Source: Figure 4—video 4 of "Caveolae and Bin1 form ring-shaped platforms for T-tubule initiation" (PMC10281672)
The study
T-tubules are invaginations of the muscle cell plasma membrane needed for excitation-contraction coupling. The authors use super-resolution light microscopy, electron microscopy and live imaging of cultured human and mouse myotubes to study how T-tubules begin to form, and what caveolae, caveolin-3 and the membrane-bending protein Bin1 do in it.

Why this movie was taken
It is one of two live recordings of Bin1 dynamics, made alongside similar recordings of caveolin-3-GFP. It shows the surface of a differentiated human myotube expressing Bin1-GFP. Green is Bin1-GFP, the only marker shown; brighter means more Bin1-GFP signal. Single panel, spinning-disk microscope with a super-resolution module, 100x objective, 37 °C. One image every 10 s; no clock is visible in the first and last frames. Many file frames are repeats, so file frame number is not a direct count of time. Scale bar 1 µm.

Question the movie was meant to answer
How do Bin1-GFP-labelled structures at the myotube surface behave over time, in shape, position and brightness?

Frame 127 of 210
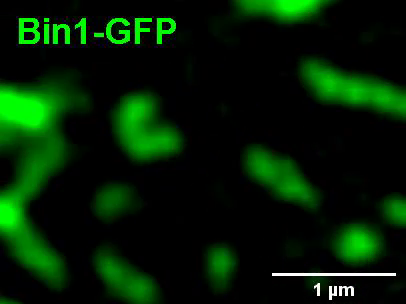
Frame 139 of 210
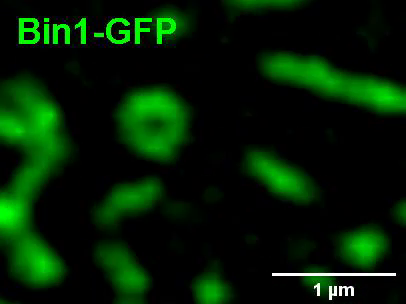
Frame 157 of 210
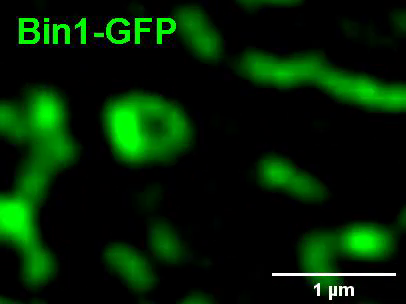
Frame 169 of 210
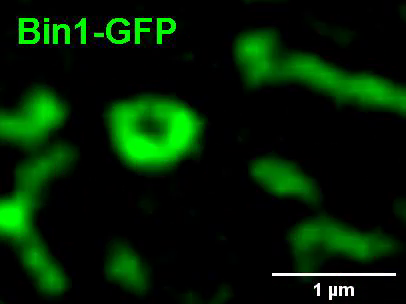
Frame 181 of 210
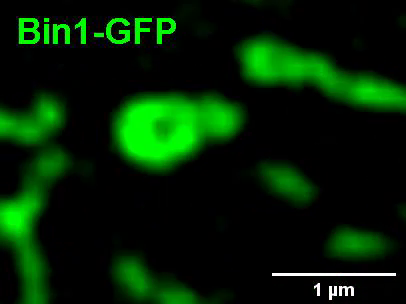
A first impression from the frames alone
The Bin1-rich sector appears to travel one way around the ring, continuing the turn of the hook's gap. Seen: the hook first opens toward the central rod and the short rods (123), then more toward the long edge rod (127), then away from the short rods (135), and closes (139). Bin1 is then highest near the closure side (146), moves to the corner and then the side facing the branched edge assembly (152-157), then toward the short rods (164), then also along the side toward the central rod (169), before evening out (175). Gap and peak both turn in the same sense, by very roughly an eighth to a quarter turn per image. The notes treat the peak as shifting or spreading, without a direction. Inference: a rotating rim, a travelling Bin1-loading front, or a tubule end winding around the rim could produce this order. With 10 s sampling and one ring, a chance order or aliasing is possible.

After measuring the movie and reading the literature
Bright Bin1 patch circles one forming ring
In one of the three muscle-cell surface rings that could be measured over time, a bright patch of the membrane-bending protein Bin1 moved one way around the rim for about 40 seconds, before a tubule grew out; the other two rings did not do this.

Two limits come first. The observation does not repeat: 1 of 3 rings tracked shows it, and the comparable Bin1 ring in video 3 keeps its bright side at 170-206 degrees for 13 images. And no available test shows whether Bin1 itself moves along the rim, because there is no bleaching, faster imaging or z-stack.

Bin1 bends muscle-cell membrane, and this study shows T-tubules sprouting from rings carrying Bin1 and caveolae. On the single complete ring of this movie, a curled rod closes and then one side becomes brightest. Each real image lasts about 10 s. The rod's opening turns counterclockwise from about -70 to -42, +30 and +55 degrees, then closes. The bright side sits near 88 degrees for two images and then moves to 139, 184, 223 and 285, after which the ring is almost even. The order survives changes of centre and heavy clipping, so saturation does not create it. A stationary pattern explains only 10-52 percent of each following profile. In three other rings none of 33 steps turns this way by 30-75 degrees.

The mechanism remains inferred. Ring signal doubles, so rigid rotation of a fixed amount of protein is unlikely. Sectors at 90 and 135 degrees dim by about 40 percent behind the patch, the 180-degree sector by 24 percent, but the 225-degree sector by only 5 percent, and one step looks more like spreading. The faint side does not follow the peak. Rim width does not differ between bright and dim parts, which speaks weakly against focus. An advancing enrichment during loading fits best, at about 40 percent; neighbouring sites loading by chance in order is close behind. By direction alone the chance is one in eight, and the stretch was chosen after viewing. A link to the tubule's exit is weak: the last clear peak is about 90 degrees from it.

The paper reports Bin1 on rings and tubules, tubule speed, and bright Cav3 spots at exit sites. Figure 4C seems to show this ring every 40 s, bracketing the sweep. Figure 5, its supplement 2, Figure 9 and the author response image show no direction around a ring. The nearest other idea is travelling F-BAR waves on immune-cell cortex (PMC5762918). What is new is one ring's directional shift of Bin1. Angular kymographs of many rings at 1 s, with spot bleaching, would decide.

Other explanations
1) Independent or neighbouring local recruitment that happened to run in order, about 30%. For: p 0.125 by sign alone, post hoc choice, no repeat in 3 rings, bright spots common on rings. Against: evenly sized steps and well-matched turned profiles.
2) A tubule tip winds round the rim as a second layer, then leaves, about 15%. For: hook arm, closure site, peak and exit side form one CCW order by eye; the 225-deg sector stays bright. Against: 90- and 135-deg sectors dim by about 40%, and the tubule leaves roughly radially.
3) Tilt or focus change, about 10%. For: single plane on a moving surface. Against: bright and dim thirds of the rim are equally wide (within 1.8 px) in all six images, correlation of width with brightness -0.42 to +0.25; total signal doubles. This is weak evidence at this resolution, so not excluded.
4) Rigid rotation of the rim, about 5%. For: matched profiles. Against: signal doubles; faint side does not turn with the peak.
5) Duplicate frames, centring or clipping artefact: unlikely, below 1%. The frame registration in a check is probably locked by the scale bar and is not used.

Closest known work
Nearest opened: PMC10281672 (source). Same ring and the idea of uneven protein on a ring before tubulation, as Cav3 spots at the later exit site. Left as new: a Bin1-rich sector changing place in one direction, in 1 ring.
PMC5762918 (opened, passages): travelling F-BAR waves on the immune-cell cortex with dimming behind the front; same kind of behaviour for a BAR-family protein, but different protein, cell and scale, and much faster.
PMC10281668 (opened, passages; Insight on the source): rings and tubules, no sweep.
PMC7381618 (opened, passages): Bin1 and T-tubule formation in zebrafish, no ring-rim dynamics in passages returned.
Abstract only: PMC5979038 (FtsZ treadmilling in membrane rings, a bacterial GTPase polymer); PMC4614383 (cooperative BIN1 assembly on tubes).

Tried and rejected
Automatic ring fit on open hooks (files 121-127) failed, so hook angles come from convex-hull deficit. Angles after 175 rejected: ring near even and the tubule biases the centre. Whole-frame drift correction rejected, probably scale-bar locked. Video 2 ring after image 11 rejected: segmentation merges neighbours. 'Gap keeps turning as the peak' rejected: after closure the faint side does not follow the peak. 'Starts at closure and ends at exit', in my first draft, withdrawn: offsets of about 35 and 90 deg. Model fit allowed negative gain and so is unusable as a turn estimate for step 157-163. Eight literature searches found no Bin1 patch moving round a ring; they cover titles and abstracts only.

